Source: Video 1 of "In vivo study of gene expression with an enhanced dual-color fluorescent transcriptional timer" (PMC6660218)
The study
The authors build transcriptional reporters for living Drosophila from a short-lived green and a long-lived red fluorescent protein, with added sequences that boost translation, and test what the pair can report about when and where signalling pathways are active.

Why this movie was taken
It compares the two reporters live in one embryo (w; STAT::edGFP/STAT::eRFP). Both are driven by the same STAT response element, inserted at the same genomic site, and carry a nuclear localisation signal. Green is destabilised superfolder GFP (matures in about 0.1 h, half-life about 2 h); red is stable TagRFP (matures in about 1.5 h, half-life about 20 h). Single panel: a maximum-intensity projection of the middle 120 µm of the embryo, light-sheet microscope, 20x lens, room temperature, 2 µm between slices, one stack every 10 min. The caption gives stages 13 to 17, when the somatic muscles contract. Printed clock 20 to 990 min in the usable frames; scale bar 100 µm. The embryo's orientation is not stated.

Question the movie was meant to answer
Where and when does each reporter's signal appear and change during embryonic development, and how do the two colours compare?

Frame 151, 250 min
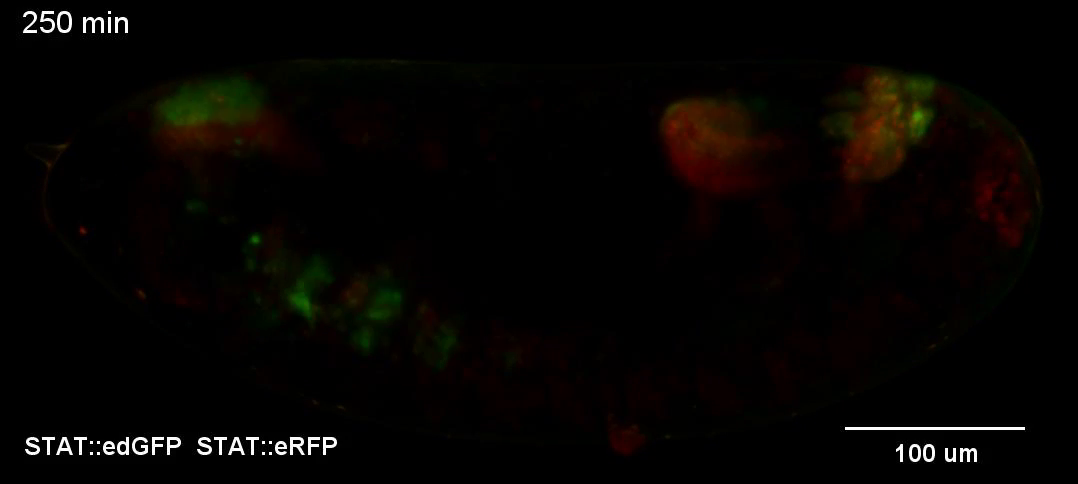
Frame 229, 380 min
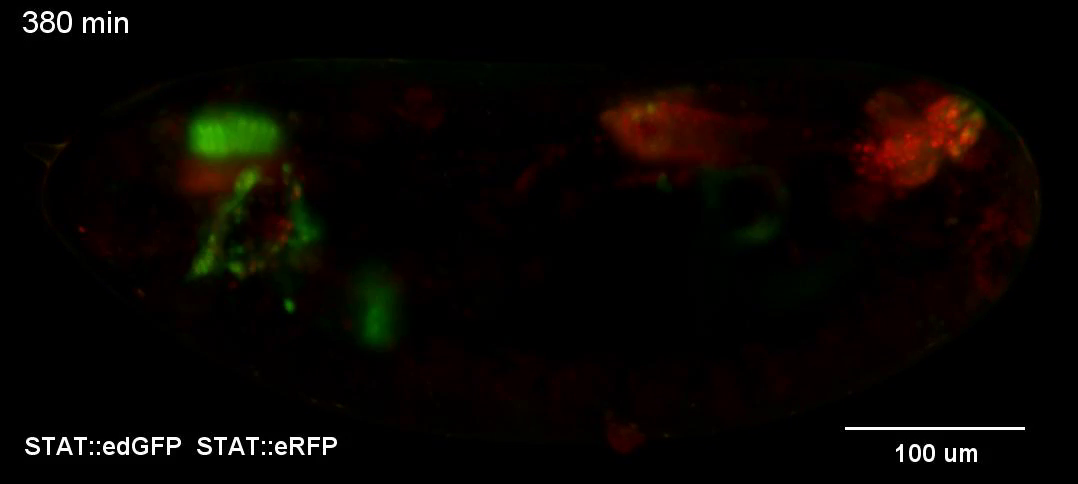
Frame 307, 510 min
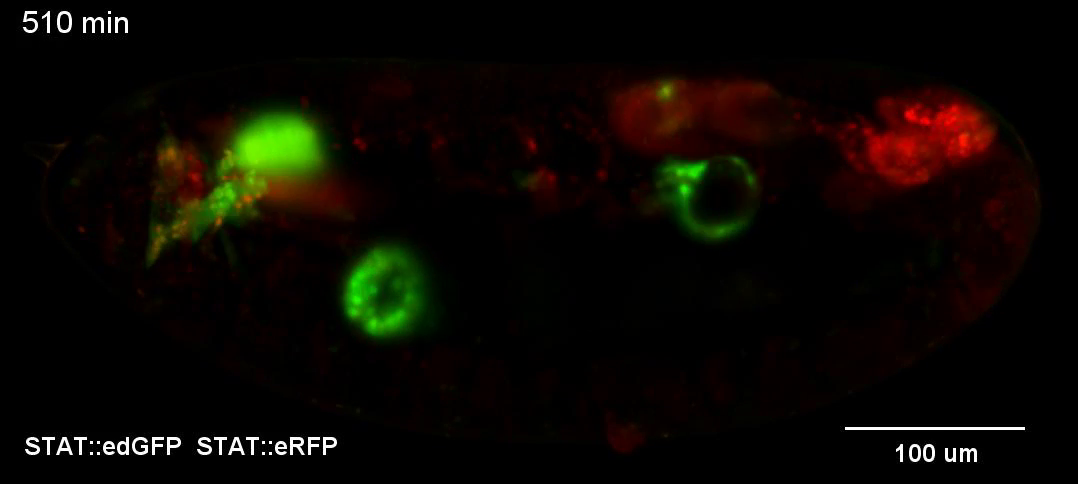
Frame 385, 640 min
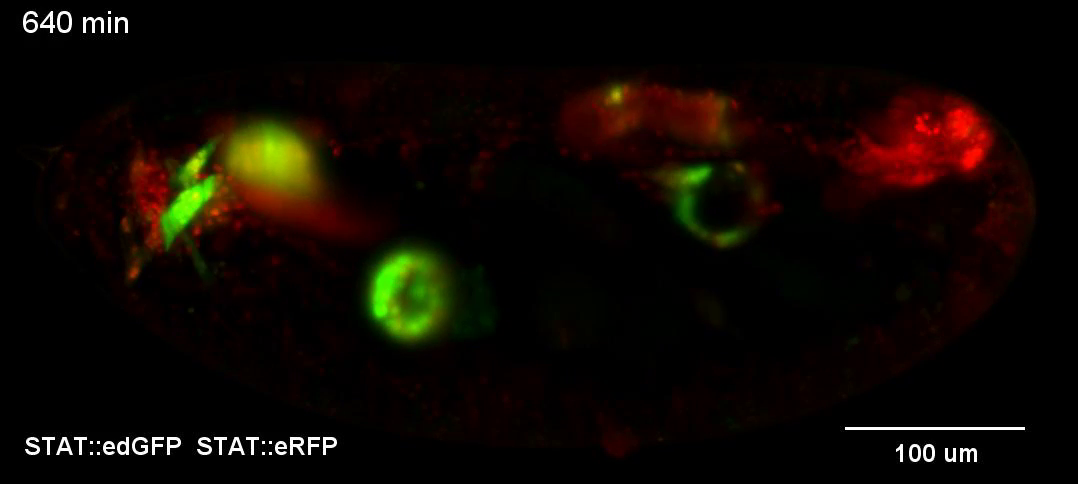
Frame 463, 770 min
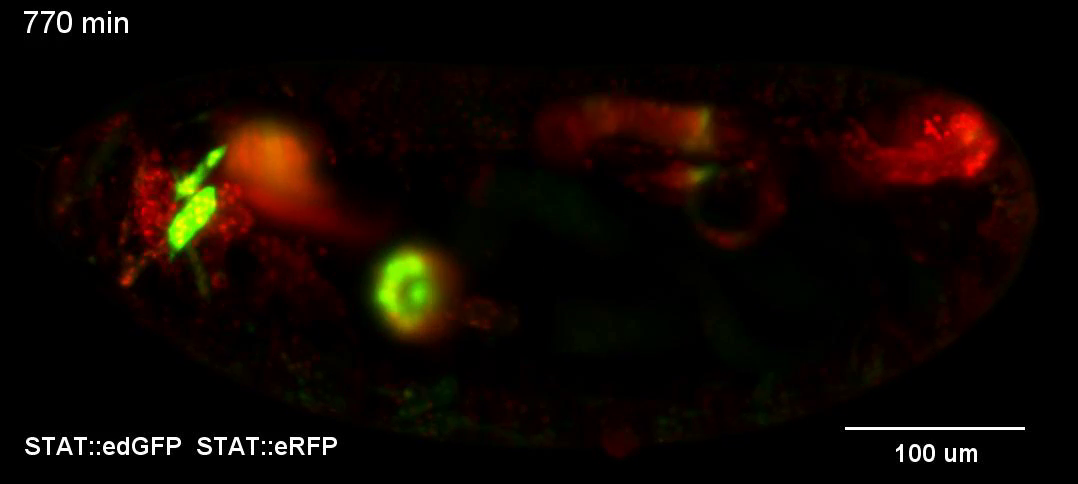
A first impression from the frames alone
The visible delay from edGFP to eRFP differs by hours between tissues under the same promoter. Seen: the presumed spiracle shows eRFP spots about an hour after its edGFP is first visible. The presumed proventriculus is edGFP-bearing from about 320-350 min but stays almost free of eRFP through 540-570 min, with an orange tint appearing at about 600-640 min. The anterior block is also edGFP-dominated for hours and takes on eRFP visibly only after about 590 min. Known: eRFP matures in about 1.5 h, so maturation alone does not predict a 4-5 h lag. Inference: synthesis may ramp up continuously in gut tissues, which holds the ratio toward edGFP; edGFP may be degraded more slowly there; eRFP may be translated or matured less well; or spiracle cells may already have been expressing before edGFP was detected. Display scaling and deeper tissue could also hide weak eRFP. If real, the timer would need calibrating tissue by tissue.

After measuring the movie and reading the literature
Hidden red, not a five-hour gut delay
In the one tissue of three where the delay can be measured from start to finish, the red reporter follows the green by about 100 to 160 minutes rather than four to five hours, because weak red is hidden under bright green; the spiracle does show roughly ten times more red per green, for reasons this movie cannot settle.

What cannot be tested comes first. Only one of three tissues gives a complete delay, from one embryo; the spiracle is already green when the movie starts and the anterior block has red from the outset. No movie here measures protein turnover in each tissue, so causes remain untested.

The first reader saw the presumed proventriculus stay green for four to five hours, while the spiracle turned red in about one, and suggested that the timer needs calibrating by tissue. The colours are as described. The delay is not. In the red channel alone, proventricular red appears in spots from about 410 min and as a clear ring by 470-490 min, after green that begins at about 290-310 min. Red inside the green mask equals background at 400 min and is almost three times background at 450. A strict threshold gives 450 min. The delay is therefore 100-160 min, near the 1.5 h maturation. Orange becomes visible only near 600 min, when red reaches a third of green. Red at background while green is already at 73 also argues against bleed-through.

I first took a shared kinetic model as support, but checks weakened it. It fits three of four regions above R2 0.96 (gonad 0.90), yet a straight line gives 0.91-0.95, maturation times of 400-800 min fit about as well, near-published constants fit the spiracle poorly (0.84), and results change with assumed gamma. It neither proves shared timing nor excludes slow maturation. The argument rests on the directly seen red onset.

One difference survives: red per inferred green synthesis is about seven to twelve times higher in the spiracle box than in the proventriculus, and larger still if the display is not linear. In Video 2 the gonad likewise stays at a red:green ratio of about 0.4 for two hours while lateral belts redden. So the reader's broader point, that red and green do not relate equally everywhere, is partly supported. Slower or saturating green degradation may contribute; apparent half-lives differ by only 1.4-2-fold. Focus, mixed regions, gain and unequal alleles remain open.

The source already plots these three tissues as normalised 3D totals: proventricular red starts about two hours after green. It gives the model, warns that degradation varies and that calibration is case by case, and shows a ubiquitin-driven control without obvious variation. TimerQuant explains how changing production shifts such ratios, and tissue-dependent eGFP half-life is published for adult flies.

Conclusion: the hours-long visible delay is mainly ordinary timer behaviour seen through a merged display; the unequal red yield is a weak lead needing raw stacks.

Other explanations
(a) edGFP is more stable in gut/pharynx, intrinsically or by saturable degradation: 35% as contributor. For: apparent green half-life 76-92 min in spiracle, 380-540 min (63-73 floor-subtracted) v 104 min block, about 150-157 late PV (movement-affected); the paper sees deviation from first order. Against: all are upper limits including residual synthesis; 1.4-2-fold is not 10-fold; Ubi-driven timer shows no obvious ratio variation.
(b) eRFP matures or accumulates more slowly in gut: 10%. For: the fits do not exclude long maturation. Against: PV red begins 100-160 min after green.
(c) Spiracle expressed before green was detected: 70% as contributor to its short visible lag. For: green at first frames; the paper infers promoter activity about 2 h before detectable dGFP.
(d) Focus, compaction, mixing of spiracle with hindgut, channel gain or gamma: 45% as contributor to scale. Untested; needs raw stacks.
(e) Unequal transcription or translation of the two alleles by tissue: 15%; untested.
(f) Bleed-through makes PV red: unlikely; red is at background with green at 73 (400 min). Compression noise beside bright green makes the 410 min onset uncertain, hence the later bound of 450.

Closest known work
Nearest: PMC6660218 (source, opened): same tissues plotted, same kinetic model, same caution; left over is only the unnormalised red-per-green difference. PMC4725204 TimerQuant (opened, passages): models sfGFP with slow RFPs in zebrafish and shows changing production alone shifts the ratio; tandem fusions, not separate reporters. PMC12193387 (opened, passages): eGFP half-life differs by adult fly tissue (general 3.7 d, midgut 3.0, total muscle 5.6, flight muscle 10.8); not PEST-destabilised, not embryonic. PMC6660214 (opened): commentary on the source; no tissue comparison.

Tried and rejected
Common-kinetics fit as proof of shared timing: rejected after a check (straight line and very long maturation fit nearly as well; gonad lower; gamma-sensitive). Gonad onset by the same rule: failed (undefined early values), so no gonad lag is claimed. Fixed boxes for PV before 340 min: rejected, other green cells cross. A 26-min spiracle green half-life: rejected as an effect of subtracting the first-frame background. Saturation: green is 235 or more in up to 10% of the PV disk and 31% of the block disk, so peak green, and thus production, is somewhat underestimated. Times after 790 min were not used for onset, because the embryo rolls. One frame was used per six-frame time point.

